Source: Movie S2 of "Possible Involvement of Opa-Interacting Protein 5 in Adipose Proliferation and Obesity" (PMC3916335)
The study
The authors ask what Oip5 (Opa-interacting protein 5), whose role in fat cells was unknown, does in fat cells and fat tissue. They change its level in cultured mouse 3T3-L1 cells and in mouse subcutaneous fat.

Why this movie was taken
To follow living differentiated adipocytes directly, alongside stainings of fixed cells. The cells are CAR-3T3-L1 (3T3-L1 stably expressing the Coxsackie-Adenovirus Receptor), differentiated into adipocytes, infected with adenovirus on day 5 and reseeded 24 h later. The caption does not say which virus was used; the text implies the one expressing Oip5, but the control (β-galactosidase) is not excluded. Single greyscale panel from a confocal laser scanning microscope; no fluorescent marker is mentioned. Cells were kept at 37°C and imaged every 6 min, from 24 to 44 h after reseeding (day 7 of differentiation). The file has 25 frames, so it may cover only part of that period; no clock is printed. White arrows were added by the authors to point out cells. Scale bar 30 µm.

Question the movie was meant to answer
How do individual living adipocytes behave over time in culture after adenovirus infection?

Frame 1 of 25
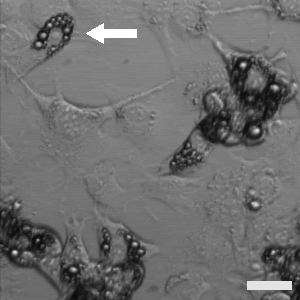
These 3T3-L1 cells are partway through becoming fat cells, and the culture is mixed. Adipocytes make fatty acids and take them up, esterify them to triglyceride and store it in droplets bounded by a phospholipid monolayer and coat proteins such as perilipin; lipolysis releases it again. No marker is used here, but the lipid refracts strongly, so it reports each cell's differentiation state. The arrowed adipocyte, roughly 25-30 µm long, holds many small droplets, up to about 5 µm across, in a horseshoe around a clear area that is probably its nucleus. This multilocular state is typical of young 3T3-L1 adipocytes, and the cell still extends a thin process toward a neighbour. Other fat-laden cells are heaped in clusters, while flat, spread cells with long processes and almost no lipid are probably undifferentiated or poorly differentiated fibroblast-like cells.

The cells were infected two days earlier and have since reattached, so the film probes whether adipocytes stay put, move, change their lipid, divide, fuse or die. Differentiated adipocytes are usually considered post-mitotic. Oip5 is known elsewhere as Mis18β, which helps load CENP-A at centromeres, so a cell-cycle effect is conceivable. One frame shows none of these behaviours yet, and the virus's identity remains uncertain.

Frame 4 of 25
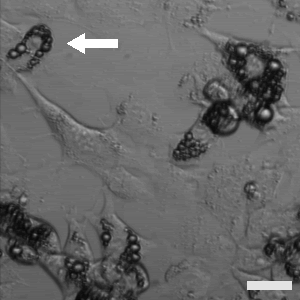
The arrowed adipocyte is crawling, so having stored lipid has not cost it its motility. Relative to nearby fixed specks, the cell has advanced roughly 20 µm in the direction of its thin process, which shortened as the body caught up. That fits a leading extension that adheres and then pulls through actomyosin contraction. The droplets travel with the clear, probably nuclear, region and keep their horseshoe arrangement, with no convincing growth or fusion. If every 6-min frame was kept, the speed would be near 1 µm/min, fast for such a cell, so the file probably skips time points.

The large fibroblast-like cell also repolarizes: it withdraws its long arm and becomes more spindle-shaped. In the cluster, one fat-laden cell has drawn up into a sphere about 25 µm across and stayed so, with a gap opening beside its neighbour. Reduced adhesion and cortical contraction could explain this; early mitosis or death is possible, but neither cleavage nor clear blebbing is visible.

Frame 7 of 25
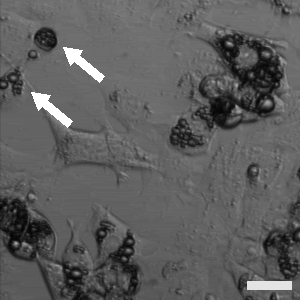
The arrowed adipocyte has come apart into two lipid-laden bodies, partitioning its droplets between them. The horseshoe first broke into two droplet groups. The arc around the clear, probably nuclear, region contracted into a compact sphere about 15 µm across, while the other group moved away, leaving a faint strand and one stranded droplet between them. The strand suggests they shared cytoplasm, as in late cytokinesis or when a crawling cell tears in two.

The authors' second arrow marks this as their event, probably a division. Still, I see no mitotic rounding of the whole cell beforehand, chromosome plate or cleavage furrow, although brief rounding could fall between frames if time points were skipped. The clear region stayed inside the sphere as it formed, narrowing to a crescent at its edge; no second one is visible yet in the departing body. Asymmetric division, fragmentation or parting of two closely apposed cells all remain possible.

The neighbouring fibroblast-like cell has drawn in its long arm, perhaps leaving a retraction fibre. In the cluster, the earlier spherical adipocyte has flattened, and a group of droplets now lies between it and its small neighbour. That return to spreading weakens mitosis or death as its explanation.

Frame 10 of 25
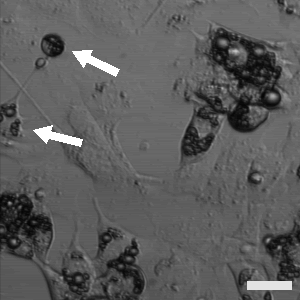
The two halves of the arrowed adipocyte are being pulled further apart, but a taut thread still joins them, which strengthens the case that they came from one cell and weakens chance parting of neighbours. Most of the separation comes from the spread half, which crawls away by about 25 µm with its droplets; the other stays a compact 15 µm sphere and shifts only slightly. The thread probably lengthens passively under that traction.

A clear sector has opened on one side of the sphere, with the droplets crowded to the other. It may be the nucleus, but droplet-free cytoplasm would look the same. The thread could be an intercellular bridge awaiting abscission or the torn-out tail of a migrating cell. After ordinary division both daughters usually respread; this sphere has not, although it shows no obvious blebbing. The bead I called a stranded droplet now looks pale-centred and elongated along the thread, so it may be a cytoplasmic swelling.

A separate straight fibre crossing the thread is the drawn-out tail of the fibroblast-like cell, which has pushed out a new broad lobe. At the cluster's edge, a small multilocular adipocyte has elongated, its droplets bracketing a clear, probably nuclear, region; the droplets that lay beside its round neighbour now sit in its near end, so they were probably its own.

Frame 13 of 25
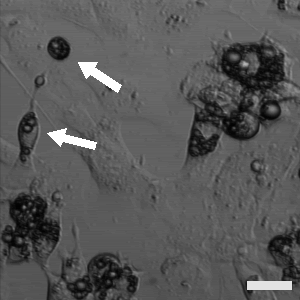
The spread body of the former arrowed adipocyte is reorganising into a polarised, crawling cell. It has narrowed to a spindle about 35 µm long, with droplets packed at both ends and a clear, probably nuclear, region between them. Active reshaping shows a working cytoskeleton, but does not prove a nucleus: enucleated fibroblasts can also polarise and migrate on flat surfaces (PMC7500557). The compact partner stays near 15 µm, unspread and without obvious blebs. Its clear sector persists into the start of this interval and is then hidden as droplets fill the outline more evenly. Both bodies have therefore shown a clear region, which is compatible with two nuclei, as true division requires, but equally with droplet-free cytoplasm.

The bead has moved from roughly 14 to 25 µm from the sphere and closer to the spindle, whose trailing process thickens toward it. The spindle cell is probably reeling in its tail. Beyond the bead the thread fades almost completely, so it may have snapped or simply thinned. At about 7 µm, the bead is too large for a midbody alone, supporting a cytoplasmic swelling.

In the lower cluster, a multilocular adipocyte withdrew its long process and then rounded to about 20 µm against a second adipocyte, so rounding here does not by itself indicate mitosis.

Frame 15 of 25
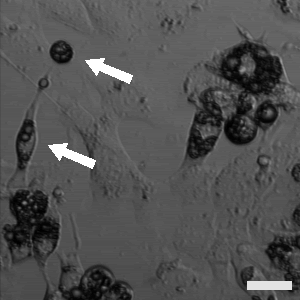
The spindle-shaped half of the former arrowed adipocyte keeps crawling away, still migrating without losing its lipid. Relative to nearby specks, its body has advanced about 5 µm, and a broad, nearly droplet-free lobe pushes ahead toward the lower-left fat-laden cluster, probably an actin-driven leading edge. Behind it, the thin tail has widened into a cone, probably as cytoplasm flows in or the membrane spreads.

The bead has stayed about 24 µm from the sphere while the spindle pulled further from it. I therefore withdraw the idea that the tail is being steadily reeled in; the bead is probably anchored, to the substrate or by the remaining thread. A faint strand still runs from it toward the sphere, so complete severance remains unproven. The sphere stays unspread, its fate unresolved.

In the upper cluster, a lobe pushed out beside the largest adipocyte and then shrank to a narrow process, suggesting that even lipid-filled cells there extend transient protrusions.

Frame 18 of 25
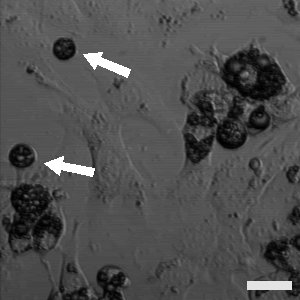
The two halves of the former arrowed adipocyte have now visibly separated. The faint strand between bead and compact sphere disappeared first. The bead then slid toward the spindle cell as the tail shortened rapidly, and the spindle drew up into a sphere about 17 µm across with no separate bead. Loss of the anchor probably let tension and actomyosin contraction pull the tail in, so my reeling-in idea was premature rather than wrong. The bead's apparent absorption supports a cytoplasmic swelling, perhaps containing a bridge remnant.

The two lipid-laden bodies are now similar in size, which makes a fairly even division more plausible, but shared nuclear inheritance remains unshown. The newly rounded cell keeps its droplets and a short stalk toward the lower cluster. It shows no clear blebs; loss of adhesion explains its shape as well as early death or another mitosis would.

Nearby, the fibroblast-like cell has also retracted its long tail, leaving a thickened tip.

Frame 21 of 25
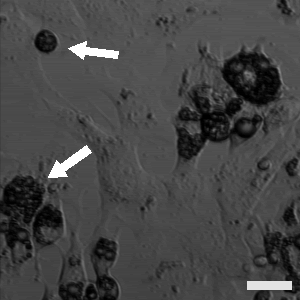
The newly rounded half of the former arrowed adipocyte has moved into the lower fat-laden cluster and can no longer be told apart from the multilocular adipocyte there. It approached along its short stalk, pressed against that cell as a droplet-filled cap, then lost its separate outline, leaving one lipid-rich body about 27-30 µm across. Stalk contraction and adhesion probably drew it in. Cell fusion is one explanation, but tight packing, overlap or engulfment would look much the same, because neither membranes nor nuclei are resolved. This active docking makes my earlier suggestion of death or another mitosis less likely.

The other half is still a compact 15 µm sphere. It has shifted by roughly 10 µm without spreading, so it is probably loosely attached and passively displaced. The fibroblast-like cell has pulled its tail in much further, leaving thin fibres behind, one of which reaches toward this sphere.

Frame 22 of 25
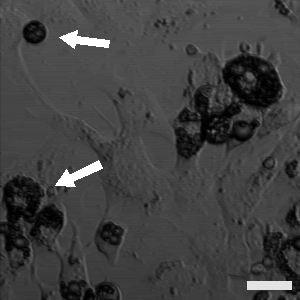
The compact half of the former arrowed adipocyte is still mobile but unspread: it has shifted about another 10 µm, farther from the fibroblast-like cell. The process linking them has thickened and bowed sideways with it, so I would revise my view of this as merely a retraction fibre: that cell has probably re-extended cytoplasm along it. The curve argues against a straight pull; the process may be pushing a weakly attached sphere, or the sphere may be drifting on its tether.

In the lower cluster, the combined lipid-rich body remains one mass about 27 µm across, now with a paler centre ringed by droplets. Droplet rearrangement around a nucleus would explain this, but neither fusion nor two nuclei is shown.

Nearby, two lipid-laden bodies formerly joined by a neck have parted, the upper moving about 10 µm away with trailing processes. Two rounded adipocytes were already packed side by side there earlier, so this is probably adherent neighbours letting go; a second division-like separation is less likely but not excluded, as the lower body lies partly outside the view.

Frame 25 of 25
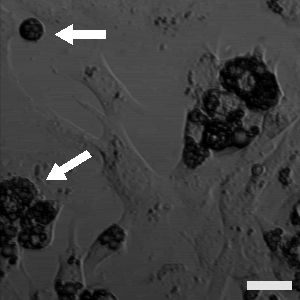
The two products of the former arrowed adipocyte end the film apart, still full of lipid, but in different states. One remains an unspread 15 µm sphere that has moved only about 3 µm; the other stays merged in outline with its host in the lower cluster, with fusion unproven. The bowed process has thinned beside the nearly stationary sphere, which weakens my suggestion that it pushes the sphere.

A separate flat cell beside the fibroblast-like cell, with its own nucleus between two groups of small dark granules, is migrating: nucleus and granules advance together by about 25 µm while a narrow neck still reaches back to the fibroblast-like cell. It has carried these two granule groups since the start, so this is a poorly differentiated neighbour moving off, probably by actin-driven protrusion. The small lipid-laden cell that had parted from its neighbour first compacts, then stretches a lipid-free tail toward a flatter adipocyte alongside. It is a motile cell still making contacts, which does not settle how it arose. Beside the merged body, a pale part of another adipocyte fills with larger droplets around a clear centre; either its droplets regrouped or a second cell wedged in.

Overall, lipid-filled cells here crawl, separate and reaggregate. The arrowed event suggests division, but without visible chromosomes or a control it cannot establish mitosis or an Oip5 effect.

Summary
Young adipocytes package triglyceride in many droplets while still adhering, contracting and crawling. No clock is printed: 25 frames at 6 min would cover about 2.4 h, but the large moves between frames suggest skipped time points, up to about 50 min per frame if the full 20 h is shown.

The arrowed adipocyte crawled with its droplets (frames 1-4), then separated into two lipid-laden bodies joined by a strand (frame 7). One, which kept the original clear, probably nuclear, region, stayed a compact 15 µm sphere. The other spread into a polarised spindle, stretching a thread with a bead on it (frames 10-15). The thread was lost and the tail and bead recoiled, probably by tension and actomyosin contraction. The spindle then rounded (frame 18) and docked into a fat-laden cluster (frame 21), where its outline stayed merged to frame 25. Other adipocytes rounded, respread, parted and regrouped, while flat, lipid-poor cells repolarised and migrated. Lipid storage therefore did not prevent shape change or migration here.

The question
The movie answers partly. Individual adipocytes stay motile and keep their lipid while rounding, separating and reaggregating. One separates into two droplet-bearing bodies (frames 1-7), linked until about frame 15 and apart by frame 18. This is the event the authors mark; the caption of the paper's companion Movie S1 says its arrows indicate division. Shared cytoplasm, similar final sizes, droplets in both bodies and a clear region seen at some time in each support that reading. Elsewhere, droplet-containing differentiated 3T3-L1 cells have been filmed dividing (PMC5407891), whereas lineage-traced primary mouse adipocytes showed no proliferation while dedifferentiating (PMC11244334).

Mitosis is not established. In the companion movie, a lipid-bearing cell rounds for several frames, furrows and becomes two adjoining spheres. Here neither whole-cell rounding nor a furrow is seen, though both could fall between widely spaced frames, and no chromosomes are visible. Asymmetric fragmentation remains possible. With one such event, no identified control movie and an uncertain virus, the movie gives neither a division frequency nor an Oip5 effect.

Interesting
1. The two products behave unequally: one spreads and migrates, while the other stays spherical and unspread from frame 7 to 25. The sphere may be poorly adherent or dying, and either product could lack a nucleus, since enucleated cells can still migrate (PMC7500557). The difference is clear; its cause is uncertain. Histone-fluorescent protein, a membrane marker and a caspase or viability reporter would separate these.

2. One product docks with a multilocular adipocyte and loses its outline (frames 18-25). This could be adhesion, overlap, engulfment or fusion; I am confident of docking, not of fusion. Binucleated 3T3-L1 adipocytes are known (PMC5407891), but how they form was not shown by this film. Mixing cells with two different cytosolic and nuclear labels, imaged in three dimensions, would test it.

3. The largest adipocyte of the upper cluster changes from loosely arranged droplets (frames 1-7) to a dense ring around a clear, probably nuclear, centre (frames 15-25). Cell contraction or droplet redistribution is likely; droplet remodelling is only possible, as focus and the film's steady dimming, to nearly half its starting brightness, may contribute. BODIPY z-stacks with myosin or lipolysis inhibitors would distinguish them.

